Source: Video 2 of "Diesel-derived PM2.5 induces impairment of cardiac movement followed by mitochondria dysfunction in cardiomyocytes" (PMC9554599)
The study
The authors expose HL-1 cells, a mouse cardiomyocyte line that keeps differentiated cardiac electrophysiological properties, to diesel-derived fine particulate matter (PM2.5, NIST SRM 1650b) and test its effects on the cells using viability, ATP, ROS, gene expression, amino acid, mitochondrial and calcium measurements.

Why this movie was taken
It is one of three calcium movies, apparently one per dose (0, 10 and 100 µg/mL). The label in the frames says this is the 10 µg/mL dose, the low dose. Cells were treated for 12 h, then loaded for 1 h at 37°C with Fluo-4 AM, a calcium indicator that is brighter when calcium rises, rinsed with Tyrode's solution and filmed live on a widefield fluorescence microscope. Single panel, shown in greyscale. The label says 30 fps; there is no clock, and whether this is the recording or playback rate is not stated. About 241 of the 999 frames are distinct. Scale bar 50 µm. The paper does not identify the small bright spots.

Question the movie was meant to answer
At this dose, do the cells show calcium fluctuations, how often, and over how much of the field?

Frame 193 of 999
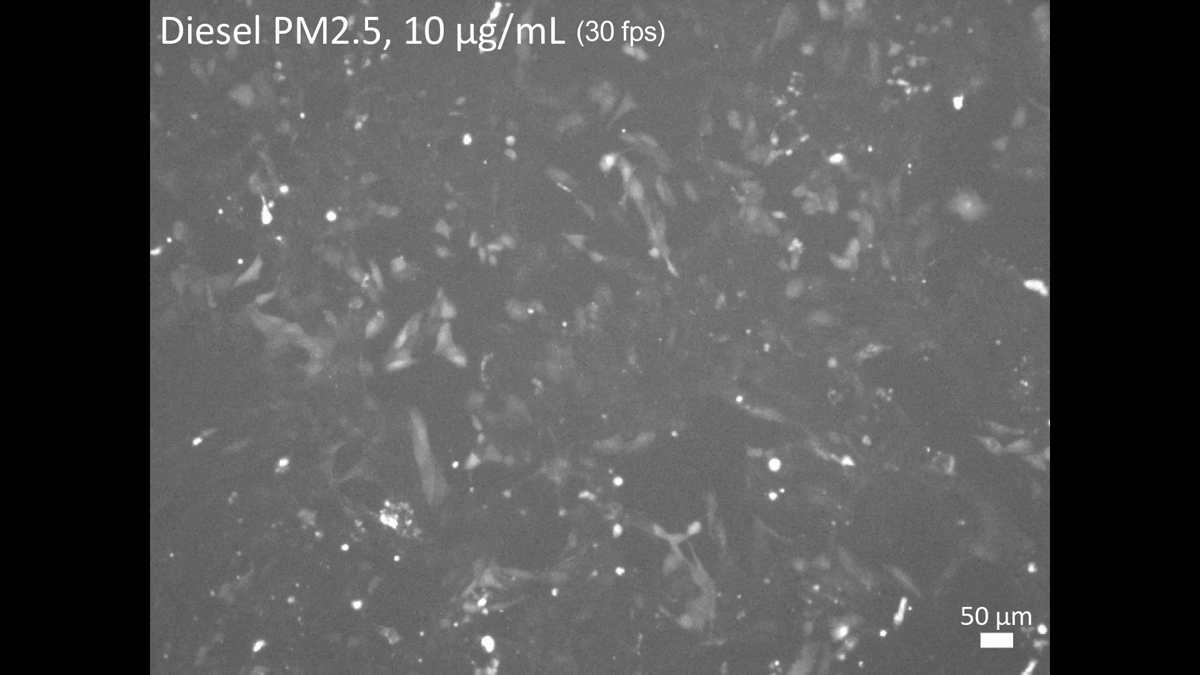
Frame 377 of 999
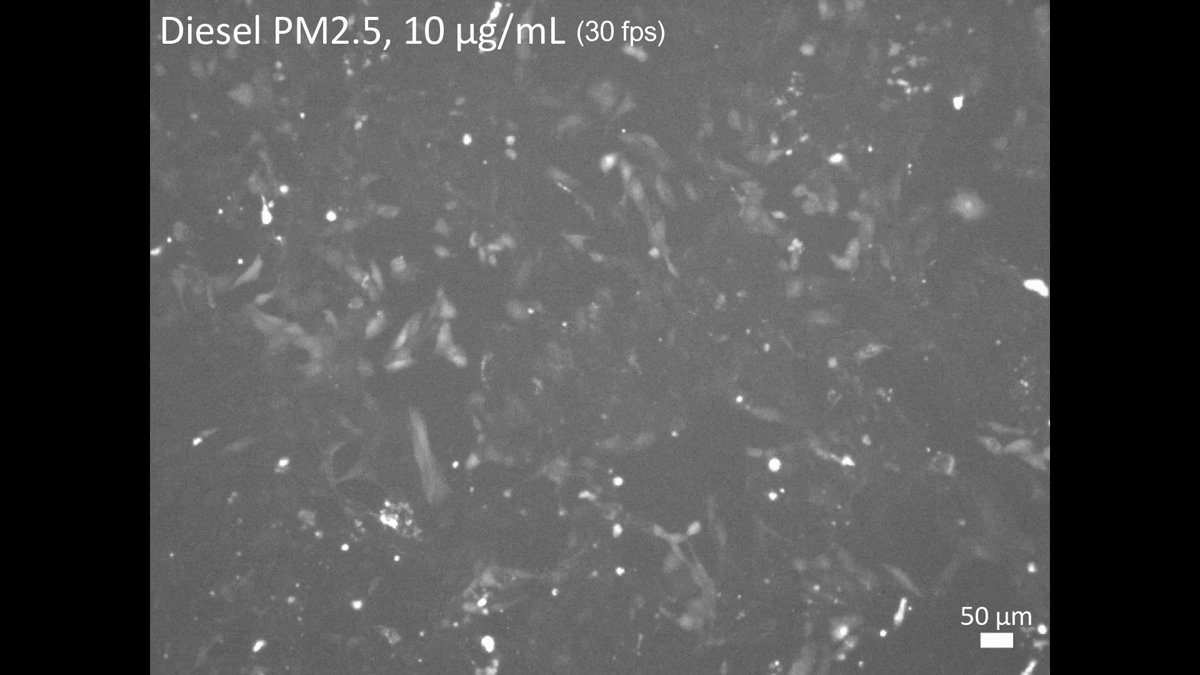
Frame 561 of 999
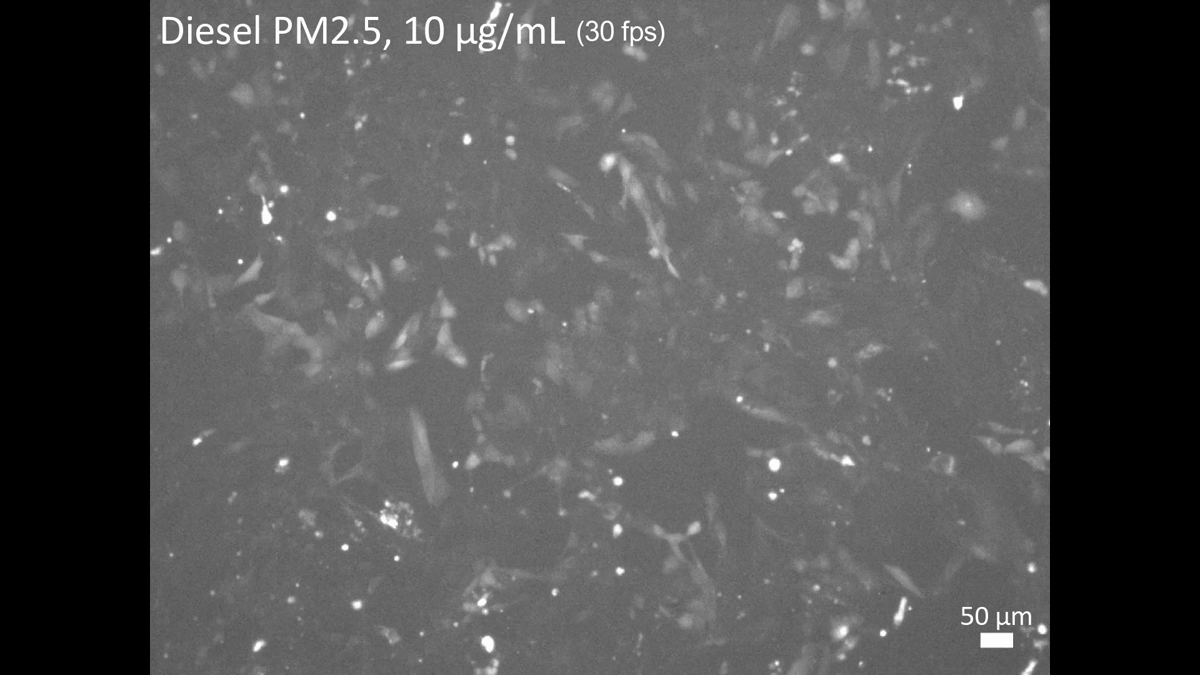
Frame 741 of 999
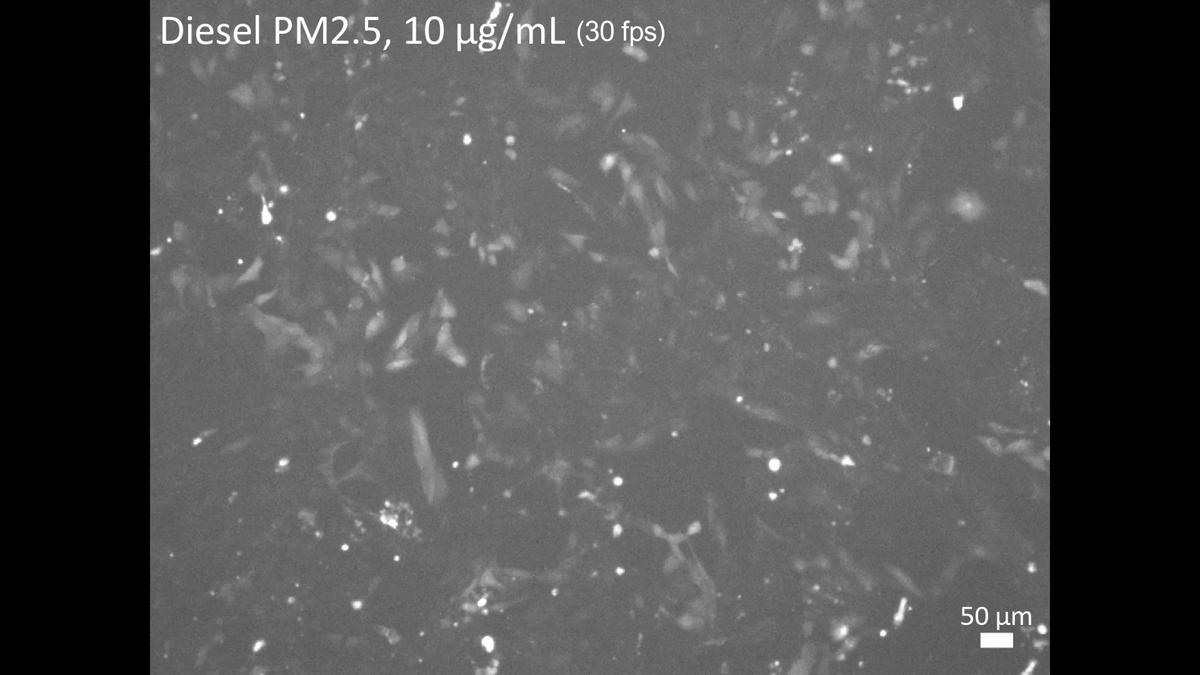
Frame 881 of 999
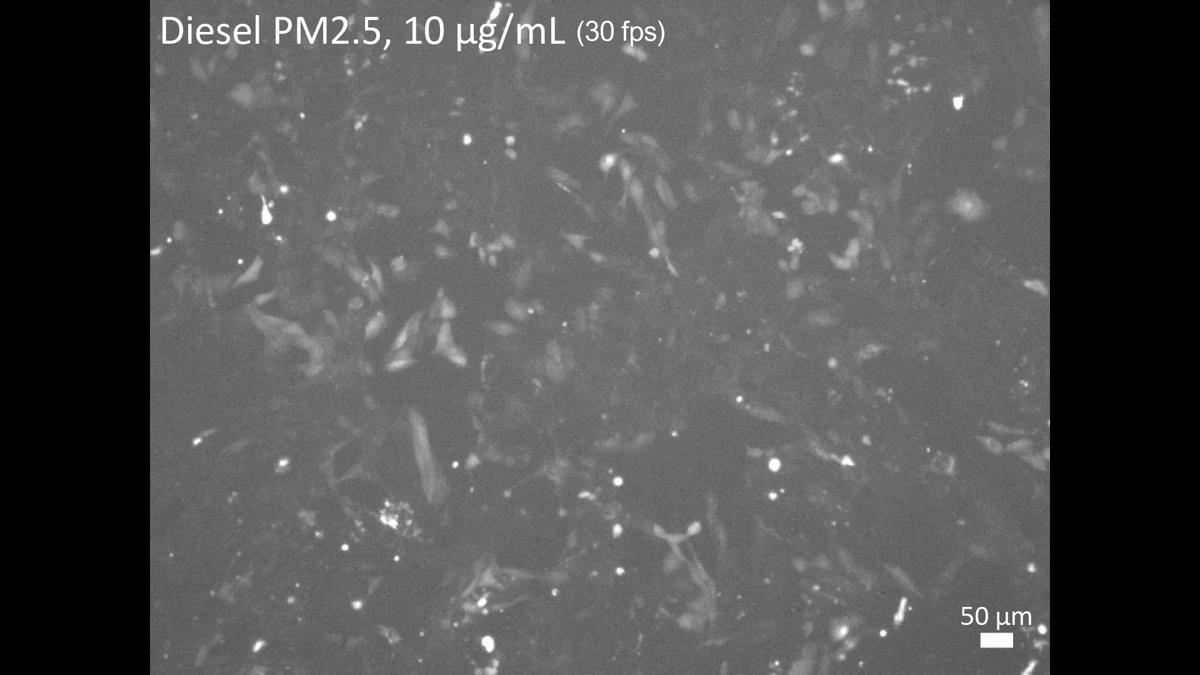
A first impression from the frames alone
The two regions pass through synchrony twice, but only the second passage slows the drift. Seen, from logged beats: around the first coincidence the cluster's offset from the nearest sheet beat runs from about -8 (frame 293) to about -2, +6, +14, +20 and +30 by frame 561, drifting straight through. Around the second, from about 613 to 861, it stays within roughly ten frames and holds at +4 for three beats. Known: two oscillators with constant weak coupling should slow similarly each time they reach the same relative phase. Inference: either coupling strengthened mid-movie, or the cluster's own rate rose toward the sheet's, so entrainment is not the only explanation. The cluster averages about 53 frames per cycle before 561 and about 50 afterward.

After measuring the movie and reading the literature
Two heart-cell patches drift fast, then slowly
In one film, two patches of cultured heart cells beating at different rates slid past each other quickly once and slowly once; the slower patch was itself beating faster the second time, and although its main part shows no detectable pull from its neighbour, one group of cells at the border did keep step with the neighbour for five beats.

Two tests come first. A gap-junction blocker, the test that would decide cause, cannot be run on a film. And one group of cells came out against a simple independent-rates reading.

The field holds two beating domains. The branched sheet on the left beats every 45.9 file frames; the elongated cluster belongs to a larger right and lower domain beating every 51.7. I rebuilt 238 raw images and timed beats to about half a frame.

The reader's observation holds in this one movie. The cluster slips past the sheet by about 0.20 cycle per beat at the first coincidence and 0.06 at the second. It stands still for one step only and never locks.

Most of this follows from the slower domain's rate. Its cluster runs at 50.9, then 53.9, then 50.0 frames, while the sheet stays near 45-47. Slipping is also slow in the opening beats, when the two are out of phase. Four of four right and central groups re-timed show the same fast-slow-fast pattern. A constant pull should make the cluster's interval depend on its place in the sheet's cycle; it does not (R2 0.03, p 0.81), though a 2-frame pull would be missed about half the time. Sheet-side groups show no effect in the other direction (0 of 4).

The evidence on the other side is at the border. A patch of the slower domain beside the sheet stays within about 3 frames of the sheet for 5 of 19 beats (661-854), up to 8 frames ahead of the cluster, then releases with a 59-frame interval. At the first coincidence it passes straight through. Chance gives such a hold in 3% of shuffles, uncorrected and picked after looking. Nor is the cluster a fixed follower of upper-right cells: the delay grew in passage 1 and explains part of the contrast.

Chance is also near: unconnected irregular oscillators produce the cluster's contrast in 14% of simulations. Neither other movie repeats it (0 of 2), though both contain regions of different rate.

What is seen: two domains, unequal slipping, a rate change, a short hold at the border. What is untested: why the rate changed, and whether current crosses the border. I favour a wandering rate (65%) over coupling that became effective mid-film (25%).

The source paper plots rate and area only. Wandering rate with shifting origin is established in cultured heart cells (PMC9541716), so this is a new case of a known kind.

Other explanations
1. Coupling that became effective mid-movie, at least at the boundary: about 25%. For: the boundary patch's 5-beat hold, absent at passage 1 (-7.8, -0.2, +6.3, +12.6), then a long 59-frame interval on release. Against: phase models do not improve the boundary or cluster fit, boundary interval-phase R2 0.06, p 0.61; upper-right cells also lead the cluster in passage 2 (topR by 2-4 frames).
2. Constant weak coupling: about 5%. It predicts equal slowing at both passages; not seen. A pull under about 3 frames is not excluded as an addition.
3. Chance between two stationary irregular oscillators: about 5% as the sole cause; 14% on two tests of the cluster.
4. Timing artefact: excluded for practical purposes; both regions share one time base, onset error about 0.5 frame.
5. Changed conduction within the slower domain: lower cells led the cluster at first and trailed later; delays behind topR changed by up to 14 frames. A contributor, not a separate cause.

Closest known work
Nearest: PMC9541716 (opened, passages): murine cardiomyocyte cultures whose beat intervals vary while the site of origin often switches. Same: wandering rate with changing activation. Differs: primary cells, electrodes, no two domains drifting past each other. 
PMC8920264 (opened, passages): pacemaker translocation in stem-cell cardiomyocyte sheets; no two-domain drift. 
PMC4452796 (opened, passages): number of activation sites depends on substrate. 
PMC517946 (opened, passages): connected asynchronous myocytes synchronise by 90 min; lasting synchrony, not seen here. 
PMC8178324 (opened, passages): joined clusters synchronise to a longer interval; here the near-locked boundary cells moved to the shorter sheet interval. 
PMC3973360 (search abstract only): drift, lock and slip in flagella. 
Left as new: the comparison of two passages in HL-1 cells and the five-beat hold at the border, in one movie.

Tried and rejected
Constant phase, linear, quadratic, step and second-half-only phase models: none beats a mid-movie slow period for the cluster; for the boundary patch none beats a constant interval. My first draft said upper-right cells lead by 8-19 frames throughout and set the cluster's rate; re-timing gives topR 2-11 and 900,220 usually more, with changing delay, so that claim is withdrawn. Against my reading: lowL and lowR drift fits sheet phase (R2 0.36, 0.25) although their own intervals do not (0.04, 0.06); control pair R2 0.61 not resolved. Delay of boundary cells against sheet phase: R2 about 0.23, p 0.50.

